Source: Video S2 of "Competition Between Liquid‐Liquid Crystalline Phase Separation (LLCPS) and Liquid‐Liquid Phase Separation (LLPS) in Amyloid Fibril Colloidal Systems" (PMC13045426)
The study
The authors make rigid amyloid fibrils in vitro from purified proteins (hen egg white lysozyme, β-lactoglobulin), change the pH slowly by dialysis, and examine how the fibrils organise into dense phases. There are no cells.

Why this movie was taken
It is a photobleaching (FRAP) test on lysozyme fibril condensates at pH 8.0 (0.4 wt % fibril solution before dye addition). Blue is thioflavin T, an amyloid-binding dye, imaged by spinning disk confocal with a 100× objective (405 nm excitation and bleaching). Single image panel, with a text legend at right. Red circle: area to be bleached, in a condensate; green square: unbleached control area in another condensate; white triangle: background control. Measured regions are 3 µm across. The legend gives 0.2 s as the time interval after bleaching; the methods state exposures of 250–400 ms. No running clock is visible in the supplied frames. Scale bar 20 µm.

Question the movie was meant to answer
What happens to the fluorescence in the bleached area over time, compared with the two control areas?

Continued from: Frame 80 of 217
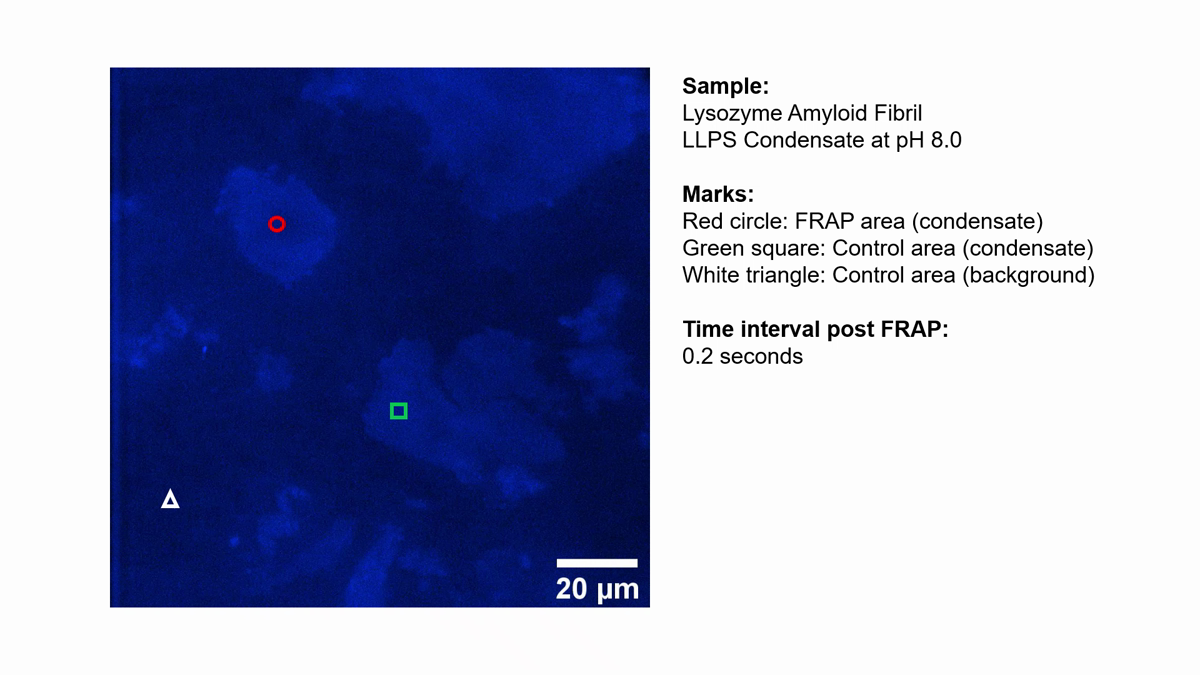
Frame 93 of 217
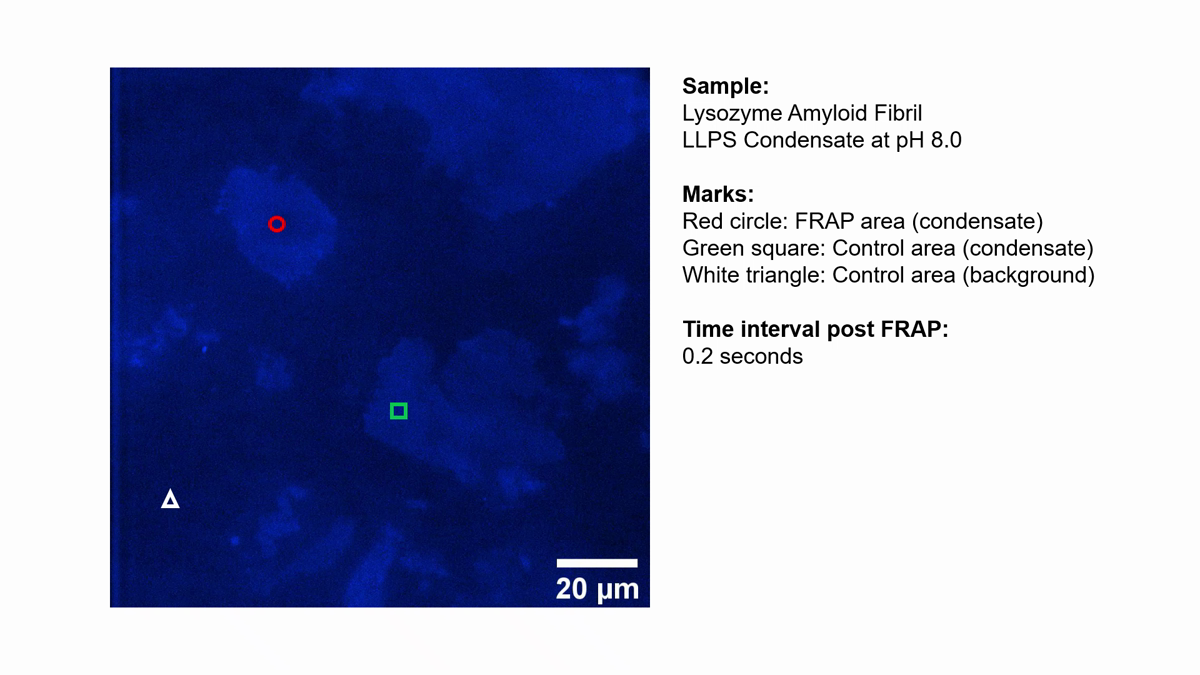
The bleached fibrils have regained a little more thioflavin T signal: by about 2 s after bleaching, roughly a quarter of the loss has returned. The gain is masked in the image itself because the target, control condensate and solution are all a few per cent dimmer than in the previous image; relative to the control, the target has risen. The zone around the marked spot and toward the far side still looks dimmer than the rims, and both condensates keep their lobes.

The return helps interpret the zone's breadth, which I left open when it appeared. The centre, the outer target and the nearby solution each regained a similar fraction, and the core kept its width of about 11 µm. Dye spreading fast enough to widen a 3 µm bleach that far before the first dim image should have gone on widening and flattening the zone. Stray or scattered bleaching light is therefore the likelier cause. The dye still missing probably stayed near where it was bleached, by tight binding or local recapture on fibrils that mix little.

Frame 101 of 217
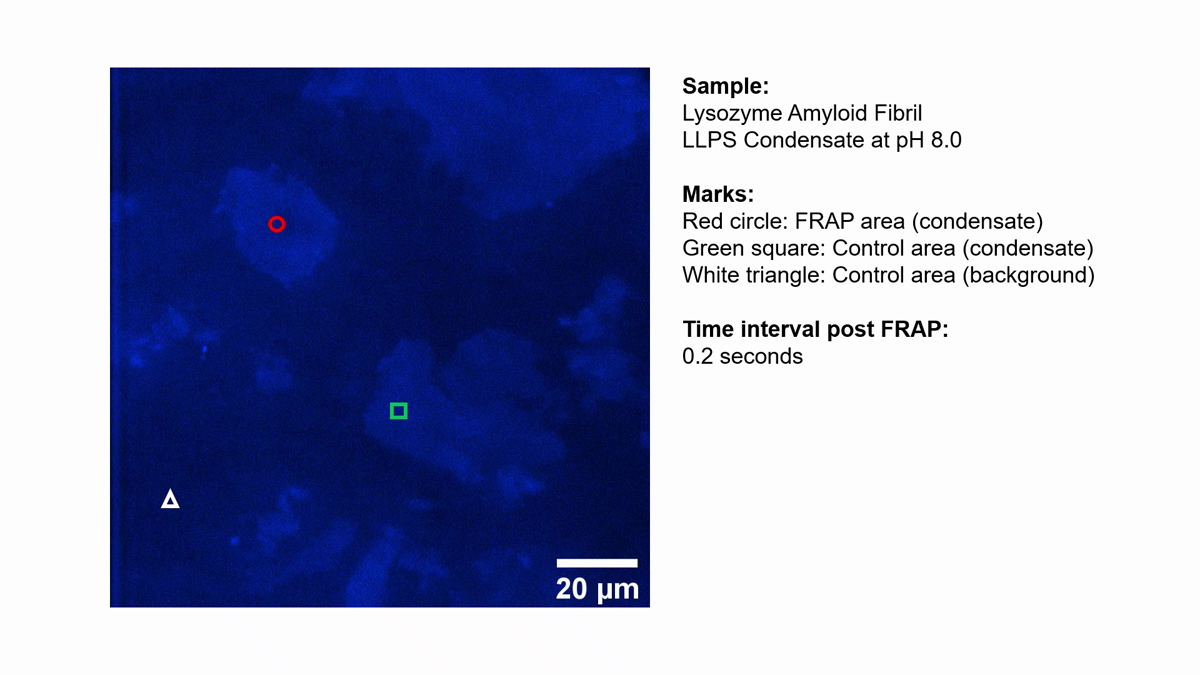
The bleached fibrils show no further return of thioflavin T beyond the quarter or so of the loss already regained. The zone around the marked spot and toward the far side remains dimmer than the rims. Signal in the target, control condensate and fibril-poor solution rises together by a few per cent, within the usual flicker. Both condensates and the smaller clumps between them keep their shapes and places.

The deficit has now lasted about 2.6 s at the stated 0.2 s per recorded image, long enough for a rough comparison with fibril motion. An isolated rod about 1 µm long (an assumed length) should diffuse at about 2 µm²/s in water and wander some 3 µm along any one direction in that time, carrying its dye. Freely wandering rods of that size should have begun to blur this zone, yet its width has not changed, so crowding, entanglement or attraction probably holds the fibrils back. Much longer fibrils would also move more slowly, so the cause remains unproven.

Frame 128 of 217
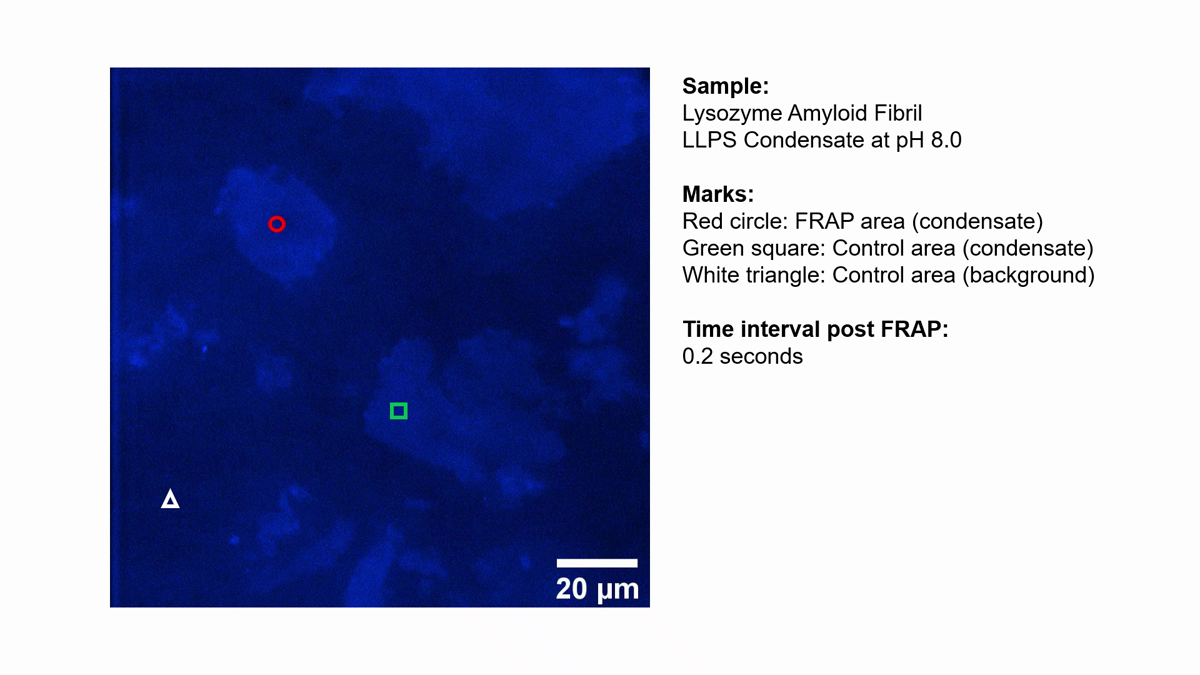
The bleached fibrils regain no more thioflavin T over this interval. About a quarter of the loss in the core had returned by about 2 s, and the level has been flat since, now 3.8 s after bleaching at the stated 0.2 s per recorded image. The zone around the marked spot and toward the far side stays dimmer than the rims, with no inward front. The control condensate shows no sustained loss, and both condensates keep their lobes.

Two phases are therefore visible: a quick, partial return with a time constant near 1 s, and a remainder that does not move on this timescale. The quick part was similar everywhere and did not narrow the zone, so it probably reflects dye exchange with the solution or dye leaving a dark state. The remainder argues for restrained fibrils that keep their dye. The authors label this a liquid–liquid condensate, and the readings need not conflict: that name concerns how the dense phase separates, while crowded, attractive rods can then relax very slowly. Seconds of stillness cannot distinguish such a viscous liquid from a gel.

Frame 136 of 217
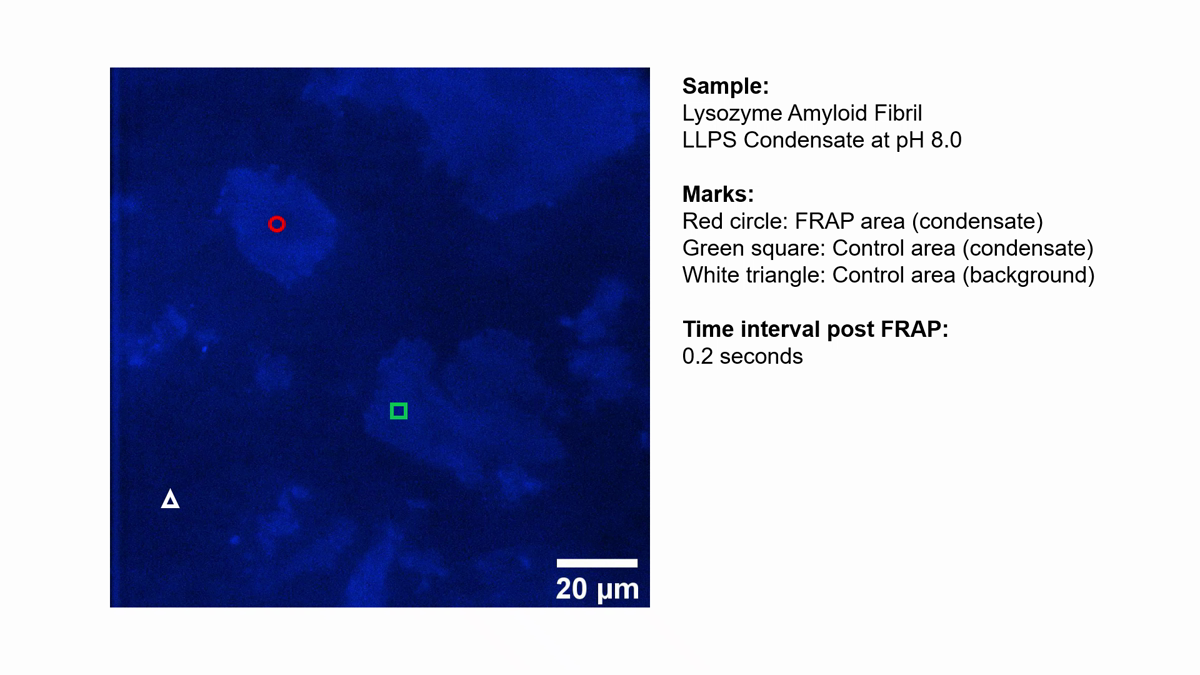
The bleached fibrils did not regain more thioflavin T over this interval. The zone around the marked spot and toward the far side is still dimmer than the rims, about 4.2 s after bleaching at the stated 0.2 s per recorded image. The control condensate keeps its lobes and, apart from a shared dimming of a few per cent, its signal. The target's notched margin varies only within image noise.

The missing inward front alone is weak evidence for still fibrils. If free dye crossed the condensate quickly and slow unbinding set the pace, the zone would refill evenly, with no front. The stronger evidence is that its contrast with the rims has stopped fading. Either bound dye mostly stays on its fibril for longer than this, or too little intact free dye is available to replace it. The persistence does not rule out a reversible dark state of the dye: the early return may partly be that, since it would recover evenly and without any movement, but the dye still missing has not switched back within these seconds.

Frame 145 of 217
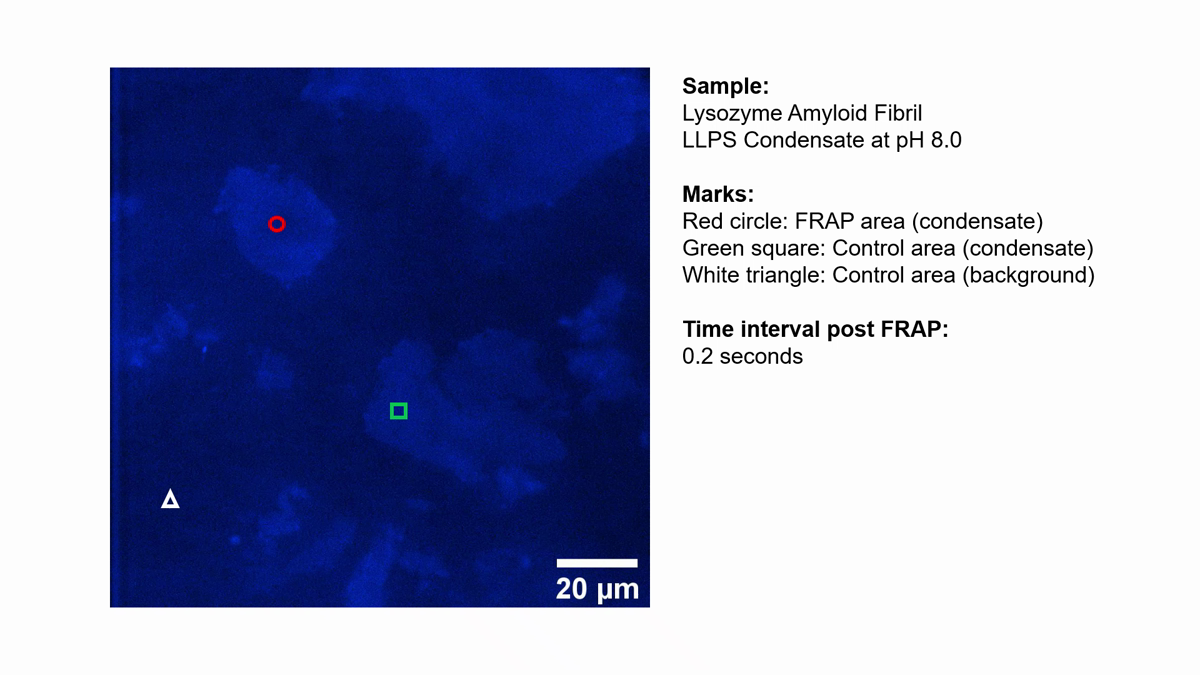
The bleached fibrils show no further return of thioflavin T, about 4.6 s after bleaching at the stated 0.2 s per recorded image. The rise of a few per cent in signal is shared by the target, the control condensate and the fibril-poor solution, so it is the usual flicker. The zone around the marked spot stays dimmer than the rims, and both condensates and the smaller clumps keep their shapes and places.

The rims carry information too. If fibrils or dye mixed within the target, the rims would lose signal as the centre gained it and the total would stay the same. During the early return the rims gained as well, and the whole target regained about 30% of its lost signal, so that return was not mixing within the target. Since then, neither centre nor rims have changed, so little intact dye has moved between them. Restrained fibrils with slow net dye exchange remain the best reading, but complete immobility is not shown.

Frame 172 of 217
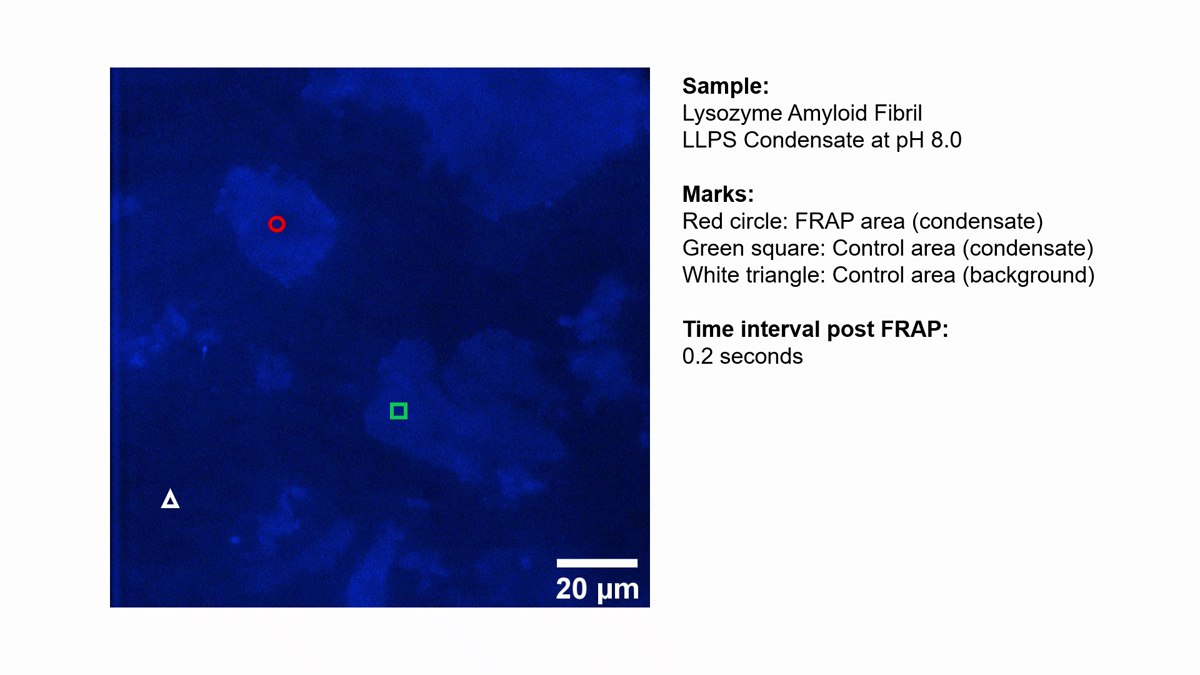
The bleached fibrils show no further return of thioflavin T, about 5.8 s after bleaching at the stated 0.2 s per recorded image. The zone around the marked spot and toward the far side remains dimmer than the rims, while the control condensate and fibril-poor solution show no lasting change. The contrast between core and rims has barely faded since the early partial return. For a zone about 11 µm wide, that puts net dye spread through the fibrils probably below a few tenths of a µm²/s, clearly slower than the 2 µm²/s of a free 1 µm rod.

The condensate's shape gives a second, dye-independent clue. The target keeps its small projection and notched margin. If its surface tension were about 1 µN/m (an assumed value, at the low end of the roughly 1–100 µN/m reported for protein condensates, PMC8514506), a liquid lobe a few micrometres across that had not rounded in 6–8 s would need a viscosity of roughly two thousand times that of water. Lower tension would weaken that bound, and a gel-like network would hold its shape too.

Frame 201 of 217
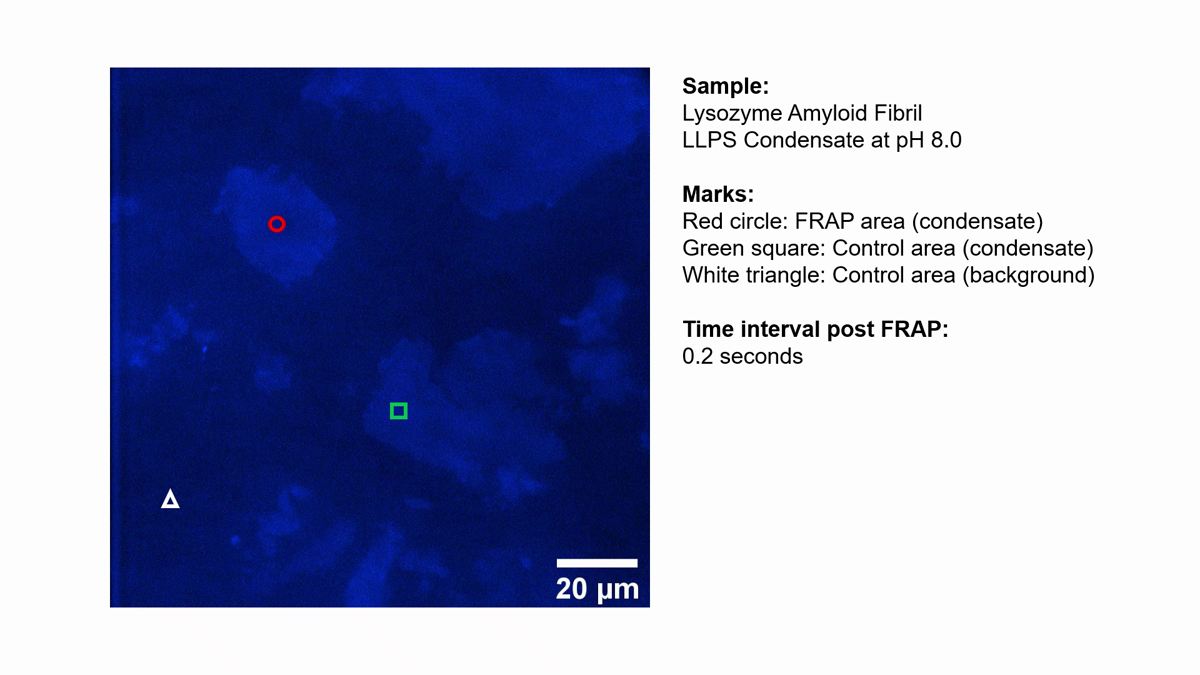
The bleached fibrils show no further return of thioflavin T, about 7.2 s after bleaching at the stated 0.2 s per recorded image. The zone around the marked spot and toward the far side remains dimmer than the rims, with the same contrast as at about 2 s apart from a change of a few per cent at most. Slow refilling is therefore very small on this timescale. The control condensate and fibril-poor solution show no lasting change.

The control condensate adds a test that does not depend on bleaching. Its two upper lobes stay separated by a narrow fibril-poor cleft, which neither closes nor rounds out. Surface tension in a runny liquid would tend to fill such a cleft, so the fibrils there also seem to rearrange slowly, and the target's stillness is unlikely to be caused by light damage alone. Entangled or mutually attracting rods would probably behave this way, though one optical section cannot show how the lobes join above or below.

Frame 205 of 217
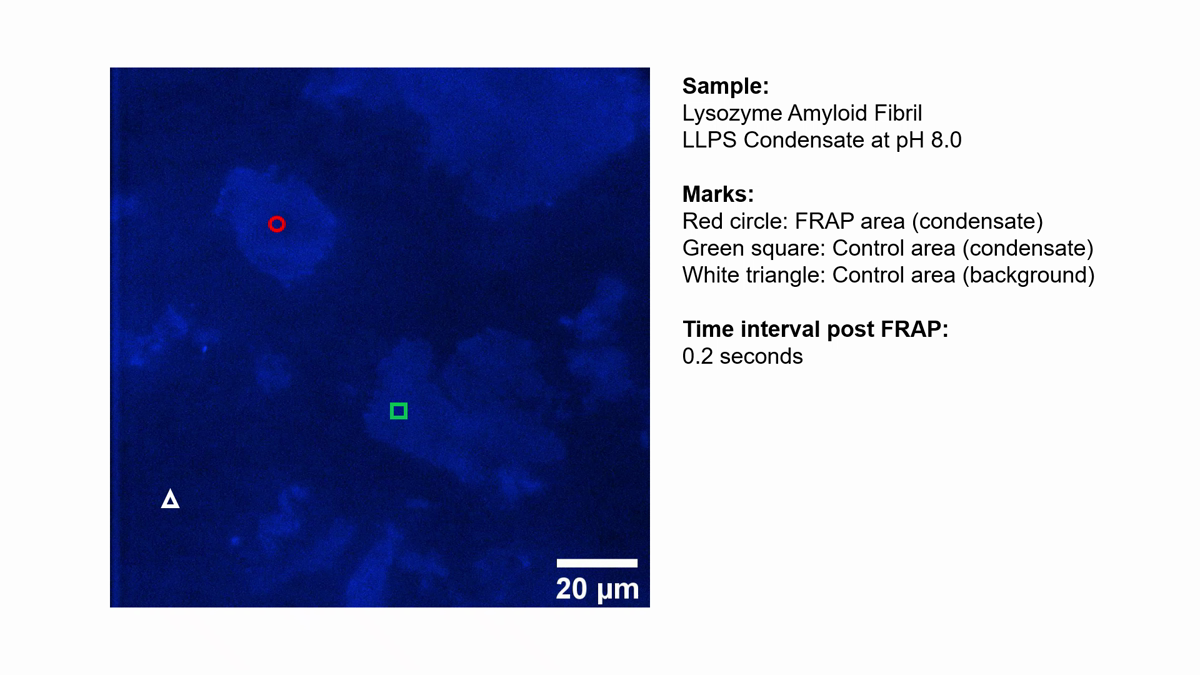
The bleached fibrils did not regain more thioflavin T in this next recorded image, about 7.4 s after bleaching at the stated 0.2 s spacing. The zone around the marked spot and toward the far side is still dimmer than the rims. The target, control condensate and solution all dim by several per cent together, the usual flicker, and the control keeps its cleft.

My shape arguments, including the cleft, left out one alternative: the condensates might be stuck to the chamber glass. Lysozyme fibrils should still carry net positive charge at pH 8.0 and bare glass is negative, so adhesion could pin the outlines even if the interior were fairly fluid. The movie does not show how near the glass this section lies. Pinned edges would not by themselves stop fibrils mixing inside, however, so the lasting bleached zone remains the better evidence for slow net exchange of dye and fibrils.

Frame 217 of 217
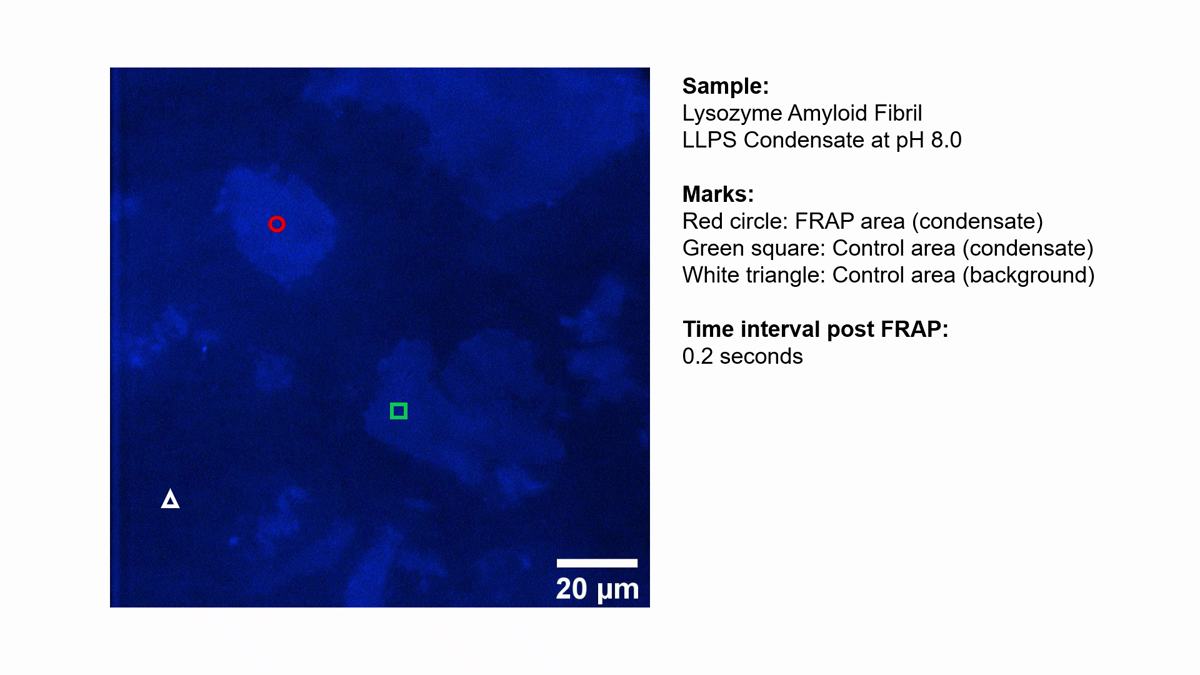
The bleached fibrils keep their deficit to the last new image, frame 214, about 7.8 s after bleaching at the stated 0.2 s per recorded image. The signal around the marked spot is still below its starting level and dimmer than the rims, with about a quarter of the loss regained. Frame 217 shows the target bright and even again, but this is the first pre-bleach image shown once more, down to the same random noise, so the recording has looped and no recovery happened there.

Both condensates keep their lobes. Overall, the target lost signal abruptly while the control condensate and distant fibril-poor solution did not. About a quarter of the loss returned within roughly 2 s, evenly across the zone, and then the level stayed flat. The quick part probably reflects dye exchange or dye leaving a dark state. The fibrils probably mix little over these seconds, retaining or locally recapturing the rest. Longer observation would be needed to distinguish a very viscous liquid from a gel.

